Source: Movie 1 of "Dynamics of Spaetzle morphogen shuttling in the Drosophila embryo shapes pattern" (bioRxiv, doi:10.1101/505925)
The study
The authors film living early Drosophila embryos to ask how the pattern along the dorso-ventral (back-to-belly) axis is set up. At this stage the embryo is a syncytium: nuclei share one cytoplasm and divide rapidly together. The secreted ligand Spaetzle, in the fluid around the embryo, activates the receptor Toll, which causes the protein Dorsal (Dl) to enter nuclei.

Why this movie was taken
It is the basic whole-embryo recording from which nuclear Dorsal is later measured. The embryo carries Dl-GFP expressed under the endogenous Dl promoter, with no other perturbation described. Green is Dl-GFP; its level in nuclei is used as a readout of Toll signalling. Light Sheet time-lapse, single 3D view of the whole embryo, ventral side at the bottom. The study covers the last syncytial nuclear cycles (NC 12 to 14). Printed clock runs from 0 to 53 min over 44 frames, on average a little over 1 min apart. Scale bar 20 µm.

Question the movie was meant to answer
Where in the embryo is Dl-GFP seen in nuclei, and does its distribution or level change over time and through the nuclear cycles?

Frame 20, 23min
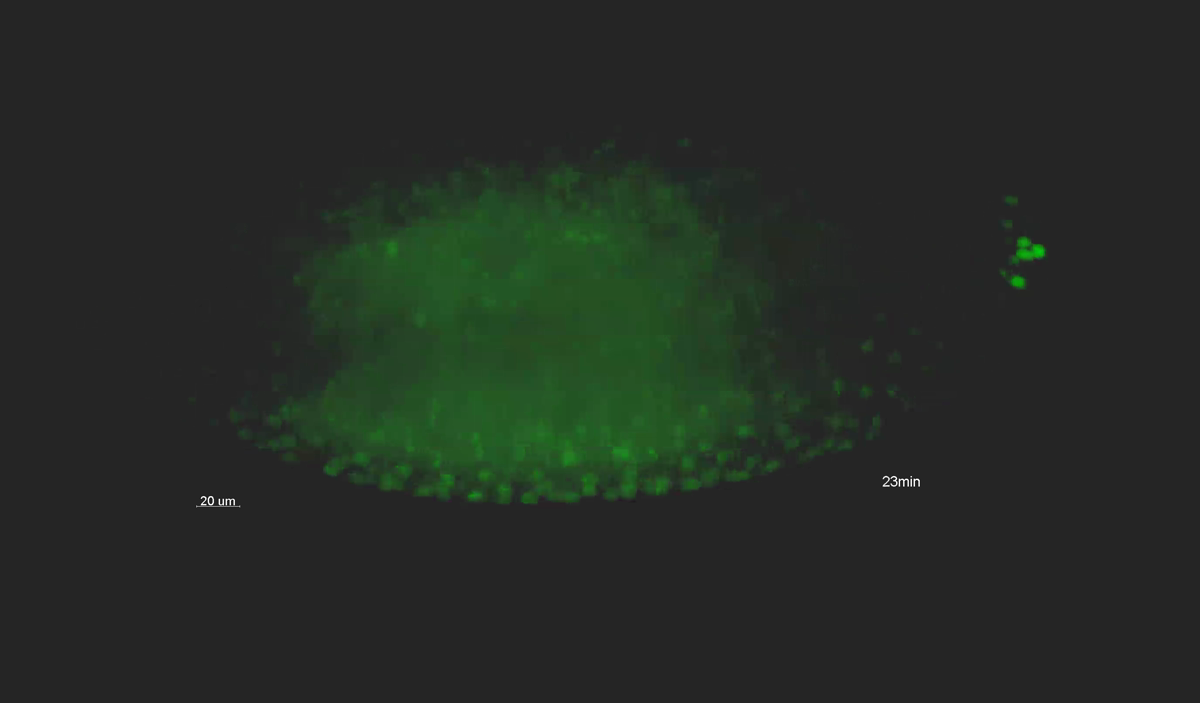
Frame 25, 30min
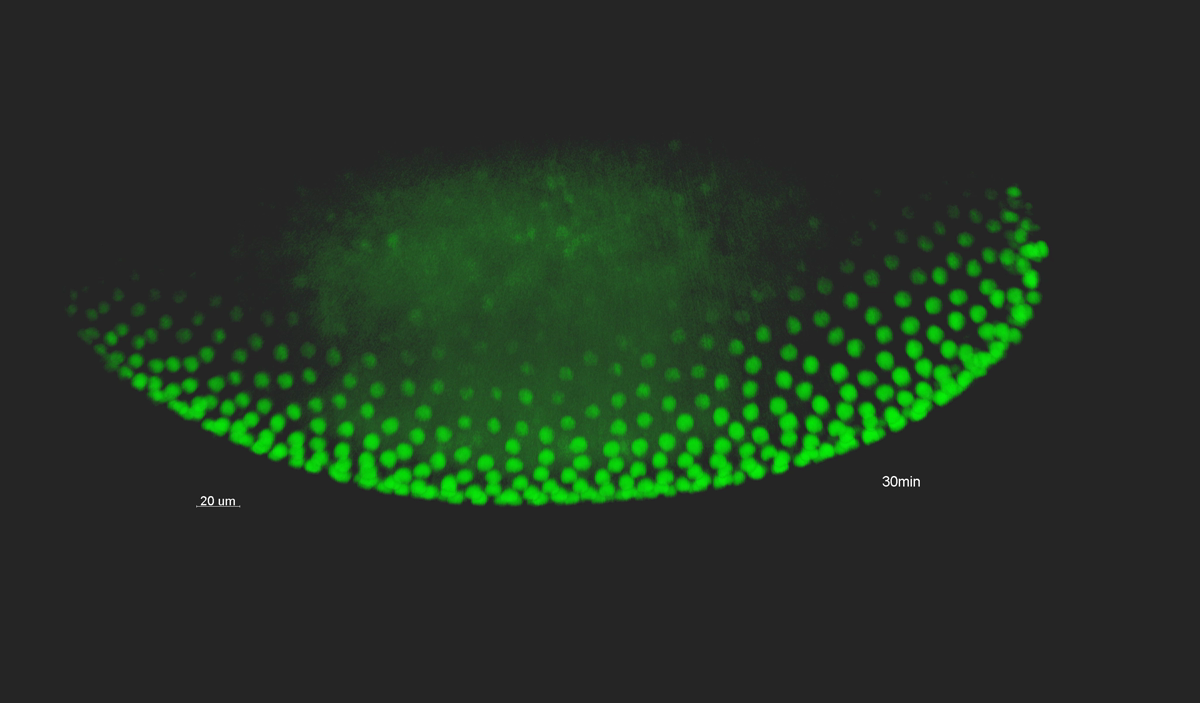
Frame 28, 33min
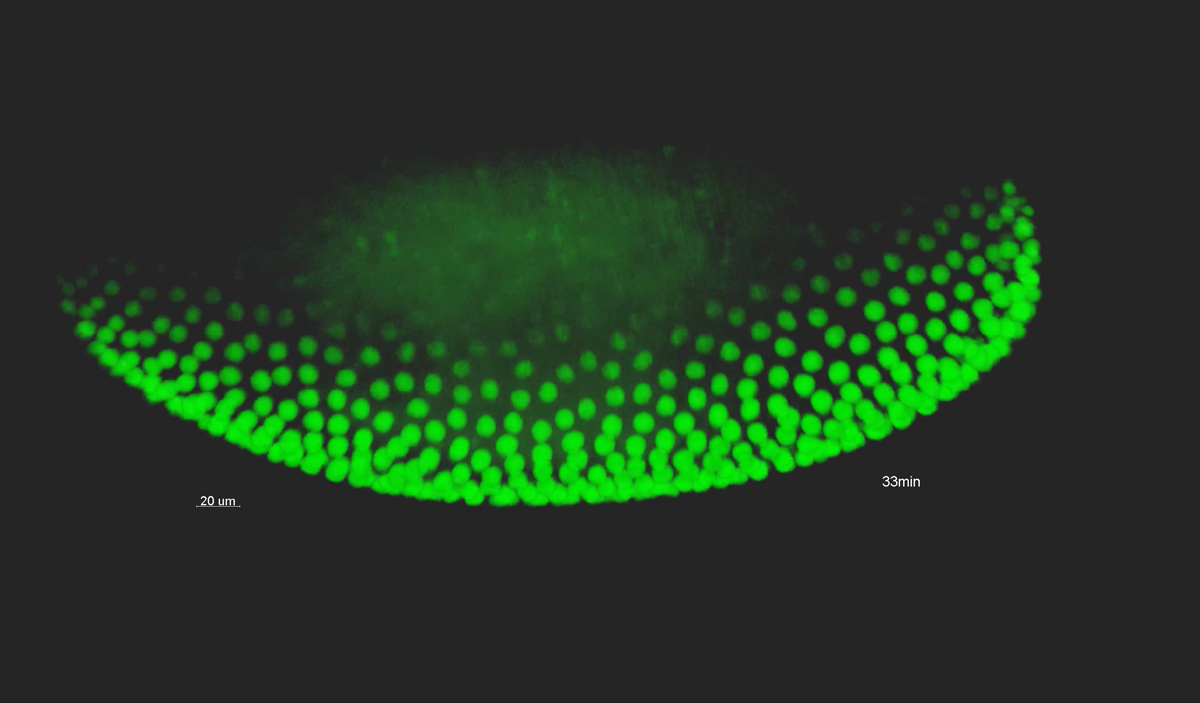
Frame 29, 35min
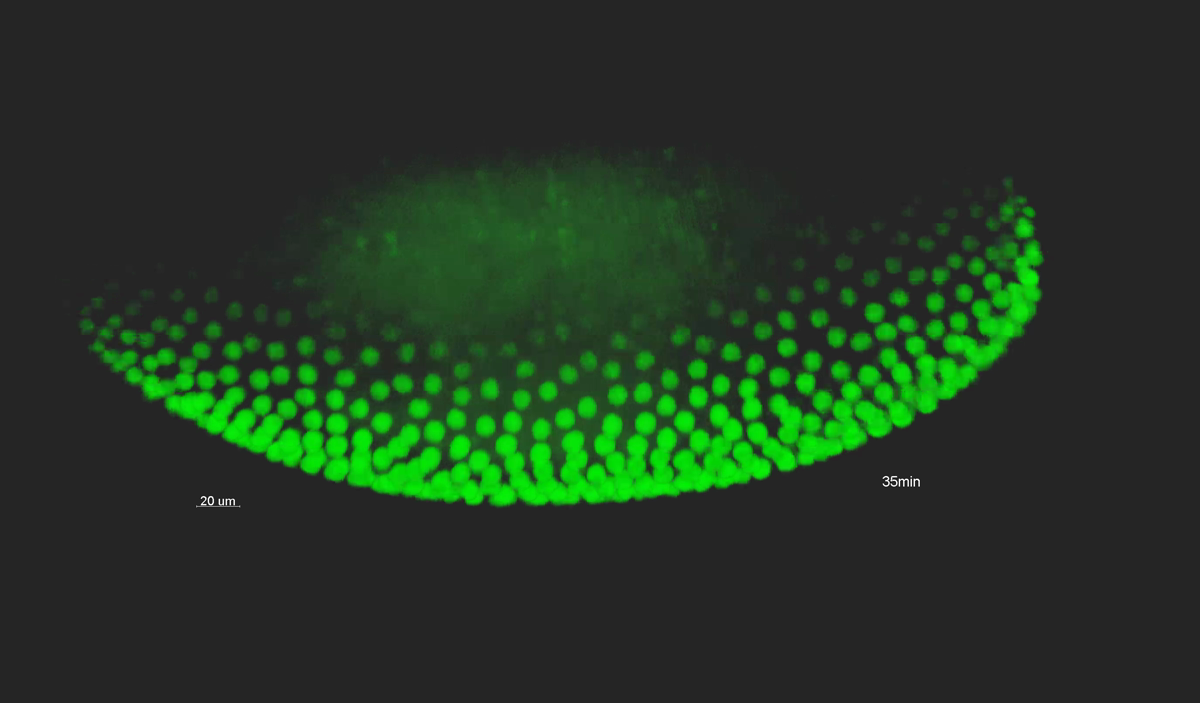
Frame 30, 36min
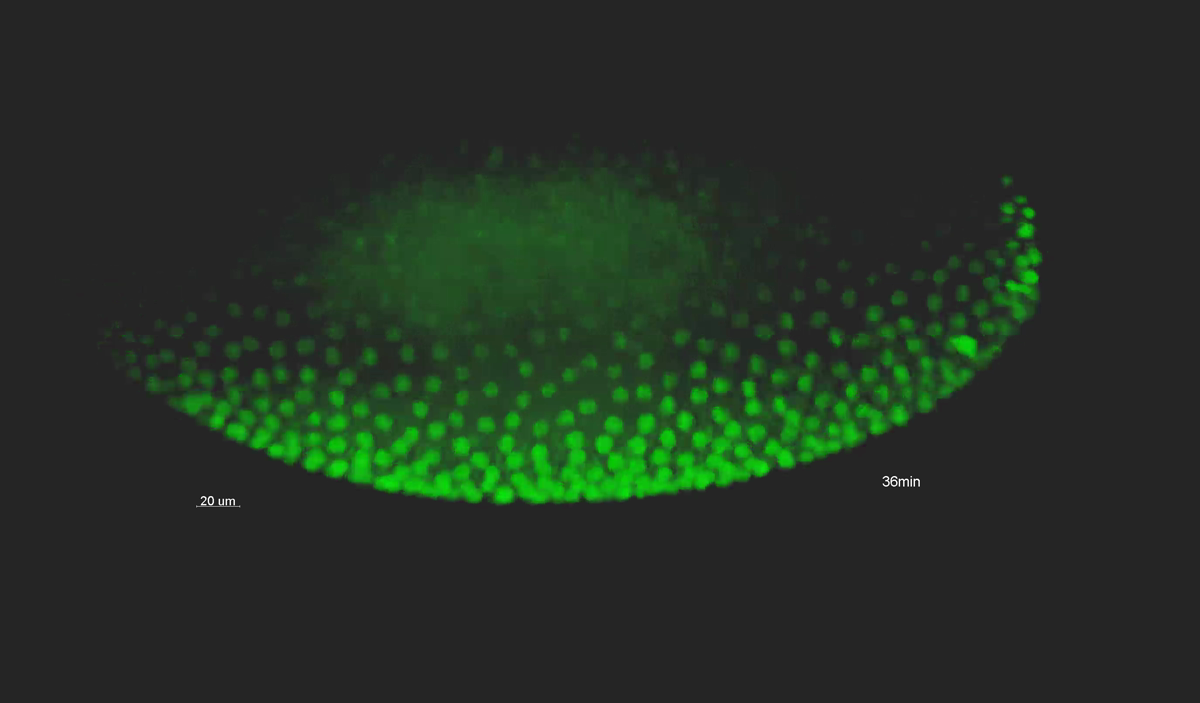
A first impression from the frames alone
Probable pole cells hold nuclear Dorsal through two syncytial losses. Seen: at 22-25 min and again at 37-39 min the syncytial nuclei lose Dl-GFP, while a small cluster at the posterior tip stays bright. At 11 min, one loss earlier, no such cluster survives. Established: pole cells become membrane-bound around NC10 and then leave the synchronous syncytial cycle. Inference: nuclear Dorsal in the forming germline is uncoupled from the syncytial cycle from about NC11, so these cells either have their own Toll input or keep Cactus-free Dorsal trapped at closure. The background does not mention germline Dorsal, and the cluster is also an internal control against bleaching or a global stop in signalling.

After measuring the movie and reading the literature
Probable germ cells keep Dorsal while neighbours divide
In one fly embryo, when the shared-cytoplasm nuclei lose the Dorsal protein as they divide, some of the nuclei at the tail tip, probably those of the future germ cells, keep it, most simply because those cells are not dividing at that moment.

What cannot be tested comes first. The recording has no germ-cell, membrane or DNA marker, shows one embryo, and has no usable repeat, since Movies 2 and 3 derive from it and leave out the tip. That the bodies are pole cells, and why they keep Dorsal, is therefore inferred.

Dorsal leaves the syncytial nuclei when their envelopes break down at each division. The first reader noticed bodies at the posterior tip that do not follow, and the pixels confirm it at 2 of 3 losses. Nearby soma falls from 169 to 0-3 units, then in the next cycle from 201 to 14-21, while the tip stays at 103-109 and 141-145. Seven of 9 and 11 of 14 tip bodies could be followed through the two troughs; 0 of 32 and 0 of 51 somatic nuclei kept half their signal. The anterior tip is empty in the same frames.

Several measurements limit the reading. A third or more of the tip peaks are lost with the soma, and crowding hides some identities. Tip bodies appear together with the soma at frames 14-16, and nothing survives the loss one cycle earlier, so uncoupling is seen only from the second measured loss, not from NC11. An apparent brightening during the loss holds for 4 of 9 bodies at the first loss but 1 of 14 at the second, and that one was recovering from its own dip; 9 were flat. Retention is enough to explain most bodies, and new Toll input is not shown.

The simplest explanation is pole cells in interphase. They close off at NC10, then leave the somatic rhythm, and fewer divide each round (PMC6191285). An intact envelope would keep Dorsal inside. The rim body that dims, refills early and becomes two (1 case) would suit a cell dividing on its own schedule. The main rival is delayed or damaged somatic nuclei, which do hold Dorsal longer mid-embryo in Movie 2; position and recurrence make it less likely here.

The paper does not report this. Its analysis drops between-cycle frames and uses a central window. Figs 1-5, S1 and S3 were opened: only Fig 1B shows the tip, as a bright cap without comment. Nothing about Dorsal over time in pole cells was found in the passages read, but older antibody work was out of reach. It is a real, modest case that joins two known facts. Whether pole cells still receive Toll signal stays open.

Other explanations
1) Delayed, damaged or detached somatic nuclei: real precedent in Movie 2, where mid-embryo groups stay brighter than neighbours through frames 21-23 and 40-43 beside dark gaps. Against: tip position, recurrence in two cycles, 7-14 bodies. About 10%.
2) Posterior-first mitotic wave with early re-formation: the wave is real (Movie 2 frames 38, 44), but body C stays at 174-188 through frames 17-22 and 'M13 a' never dips. About 4%.
3) Rendering, gain or repeated frames: anterior control empty, background 0, frames differ. About 1%.
4) Autofluorescence or free GFP: constant autofluorescence is excluded because the tip is dark in frames 10-13; free GFP cannot be tested.
Mechanism within the pole-cell reading: trapped or retained Dorsal without new import fits the second loss (9 of 14 flat) and is not excluded at the first, where rises of 168 to 185, 133 to 159, 48 to 71 and 33 to 72 could partly reflect movement and overlap. About 55%.

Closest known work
Nearest: PMC6191285 (opened at passages): live Vasa-GFP and histone imaging; after formation PGCs no longer divide in step with the soma and fewer divide each round. Same: off-cycle pole cells. Left as new: that nuclear Dorsal follows this, with a time course at two somatic losses.
10.1101/505925 (opened): Dl exits at envelope breakdown; same reporter, pole cells not described.
PMC6519790 (opened at passages): Nanos limits Importin-alpha2-dependent import of Ftz-F1 in pole cells; no Dorsal passage returned.
PMC11643641 (opened at passages): Caspar and PGC number; Toll/Dorsal only as background in those passages.
PMC11330768 (opened): review of Dorsal levels; no pole-cell passage returned.
PMC9812407 and PMC4478533, opened at passages: nothing on nuclear Dorsal in PGCs returned.
DeLotto 2007 and the 1989 Dorsal antibody papers were not reachable and may already show pole-cell Dorsal.

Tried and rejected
General rise of Dorsal in pole cells during somatic mitosis: put forward from hand-picked bodies, tested on all, not upheld at the second loss. 'M13 a' rose 119 to 187 over frames 27-33, but only 172 to 187 after the soma had largely emptied. Anterior tip as control: empty. Equal persistence elsewhere in Movie 1: late-loss peaks outside the tip reach about 105 against 188 at the tip, mostly haze. Absence at the 11 min loss was confirmed, but no distinct cluster preceded it either, so it dates nothing firmly. One rim body dividing (dims, refills, then two bodies): plausible, 1 case, not proven. A dorso-ventral gradient among pole cells: left open, depth confounds it.

